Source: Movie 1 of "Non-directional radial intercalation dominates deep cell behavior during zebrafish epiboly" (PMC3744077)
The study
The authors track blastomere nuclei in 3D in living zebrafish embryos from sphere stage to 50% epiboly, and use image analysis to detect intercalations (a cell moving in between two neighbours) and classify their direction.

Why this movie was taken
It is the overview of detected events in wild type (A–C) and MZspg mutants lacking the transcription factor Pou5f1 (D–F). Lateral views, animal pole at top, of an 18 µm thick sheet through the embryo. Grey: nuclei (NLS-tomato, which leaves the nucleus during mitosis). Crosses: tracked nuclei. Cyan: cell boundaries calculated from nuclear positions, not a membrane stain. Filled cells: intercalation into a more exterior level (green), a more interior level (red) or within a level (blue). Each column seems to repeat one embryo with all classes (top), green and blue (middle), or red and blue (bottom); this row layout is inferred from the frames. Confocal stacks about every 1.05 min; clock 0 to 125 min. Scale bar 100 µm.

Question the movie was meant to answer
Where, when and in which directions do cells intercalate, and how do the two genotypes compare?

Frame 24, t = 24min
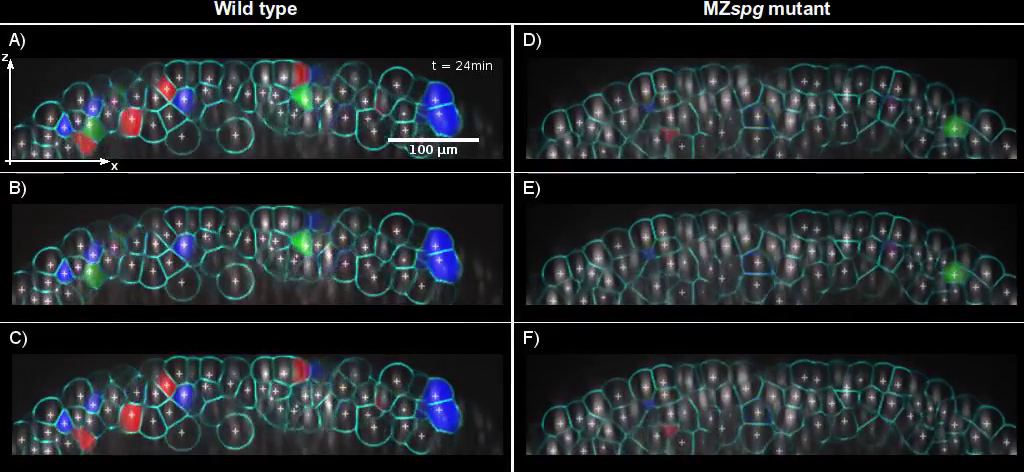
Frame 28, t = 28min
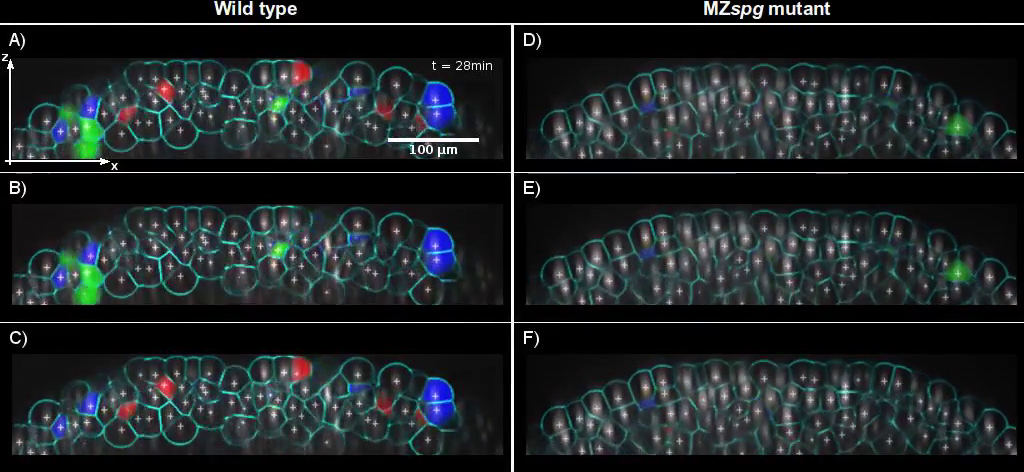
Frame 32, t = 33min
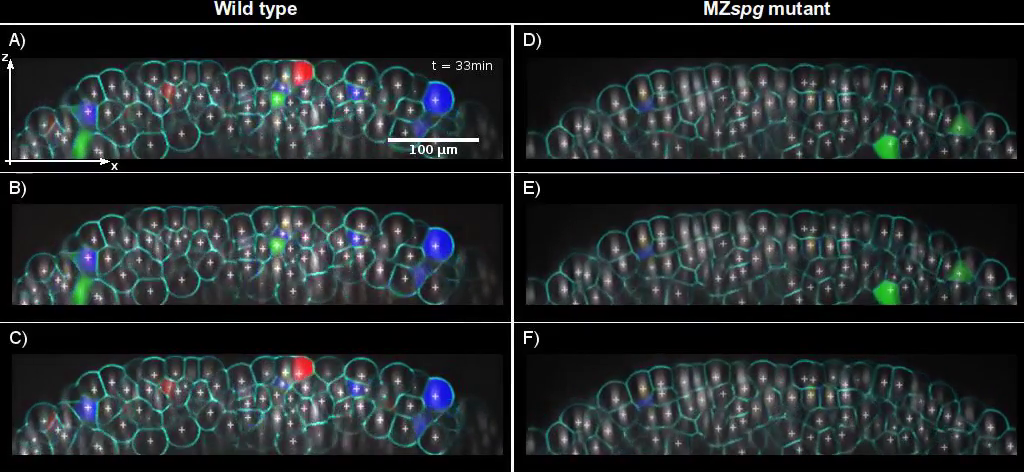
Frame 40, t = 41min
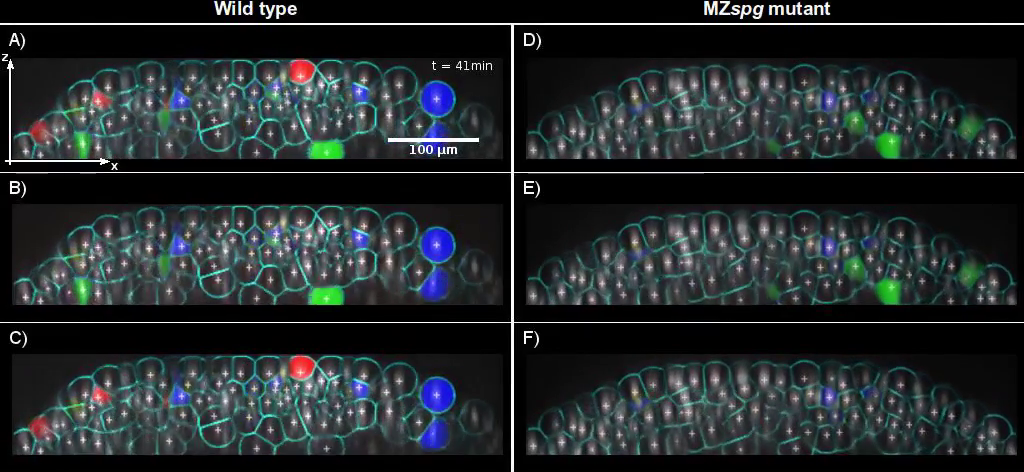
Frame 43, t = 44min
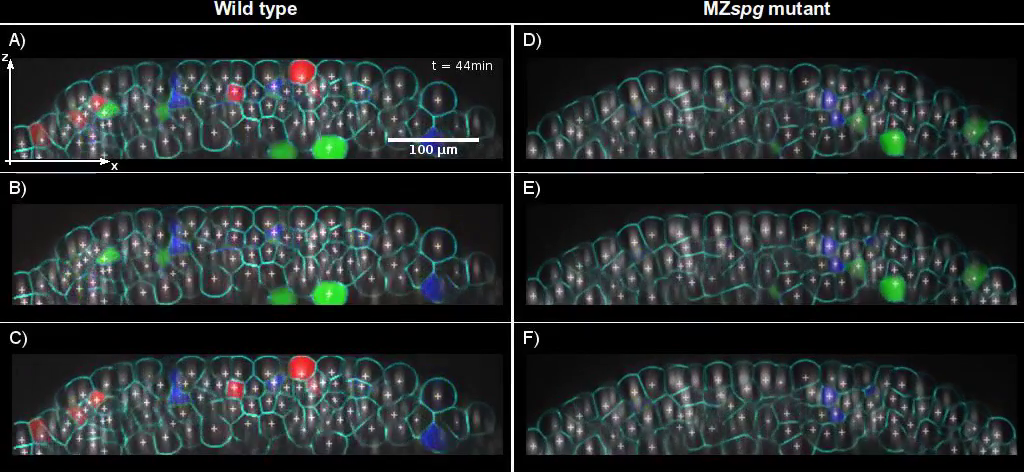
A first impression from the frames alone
Outward and inward moves repeatedly begin side by side, like local exchange. Seen: outward and inward scores start in adjoining or stacked cells near 24, 44, 70–74, 80, 86 and 95 min, and the centre thins visibly only after about 97 min. Inference: a cell leaving a level may free space for a neighbour moving the other way, so much of the traffic could cancel. Thinning would then depend on a small imbalance or on spreading imposed by the yolk and enveloping layer. Established: radial intercalation accompanies doming. A level-based classifier may also produce reciprocal scores from one geometric change.

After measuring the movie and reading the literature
Opposite cell moves meet about as chance predicts
In one wild-type zebrafish embryo, cells moving outward and inward do sometimes sit side by side, but only as often as shuffled direction labels predict, so the movies give no sign that swapping places between neighbours is common, although a rare or slow form is not excluded.

First the limits: the original 3D tracks are not available, so the decisive test was run on markers read from rendered movies of one embryo per genotype, mostly in projection, with about a quarter of events missed and few late ones.

In early epiboly, zebrafish deep cells move both towards and away from the surface. The first reader saw outward (green) and inward (red) scores starting in touching cells and proposed exchange: one cell leaves, a neighbour takes the space, and the traffic cancels.

Touching opposite cells are really there. But of the six times named, only those near 44 and 86 min gave opposite starts within 30 um and about 6 min; near 24 min, for example, the cells start about 49 um apart and meet later. In the slab, 8 of 14 pairs lit side by side were opposite, against 7.1 expected; stricter masks gave 6 of 8 against 4.1, which leans towards the finding but is within chance.

Movie 3 plots every detected event. I recovered 581 wild-type radial onsets. Of 197 pairs within 20 um and 6.3 min, 98 were opposite, exactly what shuffling the labels within time and region gives; early, middle, inner and outer subsets agree. Allowing for missed partners, planted quick exchange by 20% of outward events was detected almost always, 10% rarely, and looser timing needs about 30%. Common quick exchange is therefore unlikely in this embryo; rare or slow exchange is untested.

Some evidence goes the other way. Up-down pairs cluster slightly in time (p=0.044), and a 3D reconstruction shows more opposite pairs at 15-25 um than time-shuffling predicts. In both tests same-direction pairs rise at least as much for up-up or for pooled same-direction pairs, so nothing is specific to opposite moves. The mutant leans towards same-direction neighbours; tracking error could do that.

Stacked red-over-green needs no exchange. Inward moves start about 20 um higher than outward ones, and the paper shows upper levels moving mostly down and deep levels mostly up. Method-made mirror pairs are possible in principle, since motion is measured against local groups, but no excess appears.

The broader inference is already published: nearly balanced directions, partial cancellation, few cells leaving the centre until late, and spreading into space opened by the outer and yolk layers. A later study supports surface-cell expansion as the trigger. What remains here is a negative neighbour test; the cause of thinning was not tested.

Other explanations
1. True local exchange as a minority or slow behaviour, about 10%. For: opposite starts near 44 and 86 min; stricter slab count 6 of 8; 3D time-shuffle excess of opposite pairs at 15-25 um, 32 against 20.5, p=0.002; up-down clustering p=0.044. Against: same-direction 3D pairs rise equally (47 against 30.6), the opposite fraction is 0.41 against 0.44, and the 2D label test is flat.
2. Mirror scores forced by the method (motion measured relative to local cell groups), about 5% as a main cause. It predicts excess opposite neighbours, which is not seen; most fills also travel in the labelled direction.
3. Neighbours tending to move the same way, about 25% as a weak effect, not exclusive of the main explanation. WT 3D pairs at 6-20 um: 0.26 opposite (12 of 46) against 0.40. MZspg 2D: 0.36 of 55 pairs against 0.49, one-sided p for excess 0.98, at the lower edge of the null. Against: WT 2D shows none; the 3D heights come from crowded side views; shared tracking error was not excluded.

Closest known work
Nearest: PMC3744077 (source; opened). Same: balance, partial cancellation, passive-spreading argument. Left over: only the neighbour-pair test, which is negative for WT. PMC5364273 (opened at passages): zebrafish doming, deep cells with protrusive fronts toward or away from the EVL, surface-cell expansion as trigger; passages read do not test opposite neighbours. PMC4865533 (abstract opening only): frog radial intercalation directed outward by chemotaxis. PMC8055543 (abstract opening only): zebrafish blastoderm rigidity transition. Searches found no paper on reciprocal exchange between levels.

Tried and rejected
First marker detector under-counted red (216 against 252 green) and was replaced (322 and 259), checked on frames 60-62. Removing possible duplicate same-colour onsets left the WT result unchanged. The first power test ignored missed partners and was too optimistic; a check replaces it. The first thickness measure gave nonsense and is unused. MZspg slab has only 3-5 inward tracks, too few as a control. The 3D excess of opposite pairs was set aside because same-direction pairs rise equally. My first draft gave minute values as frame numbers for the two slab pairs; corrected here.

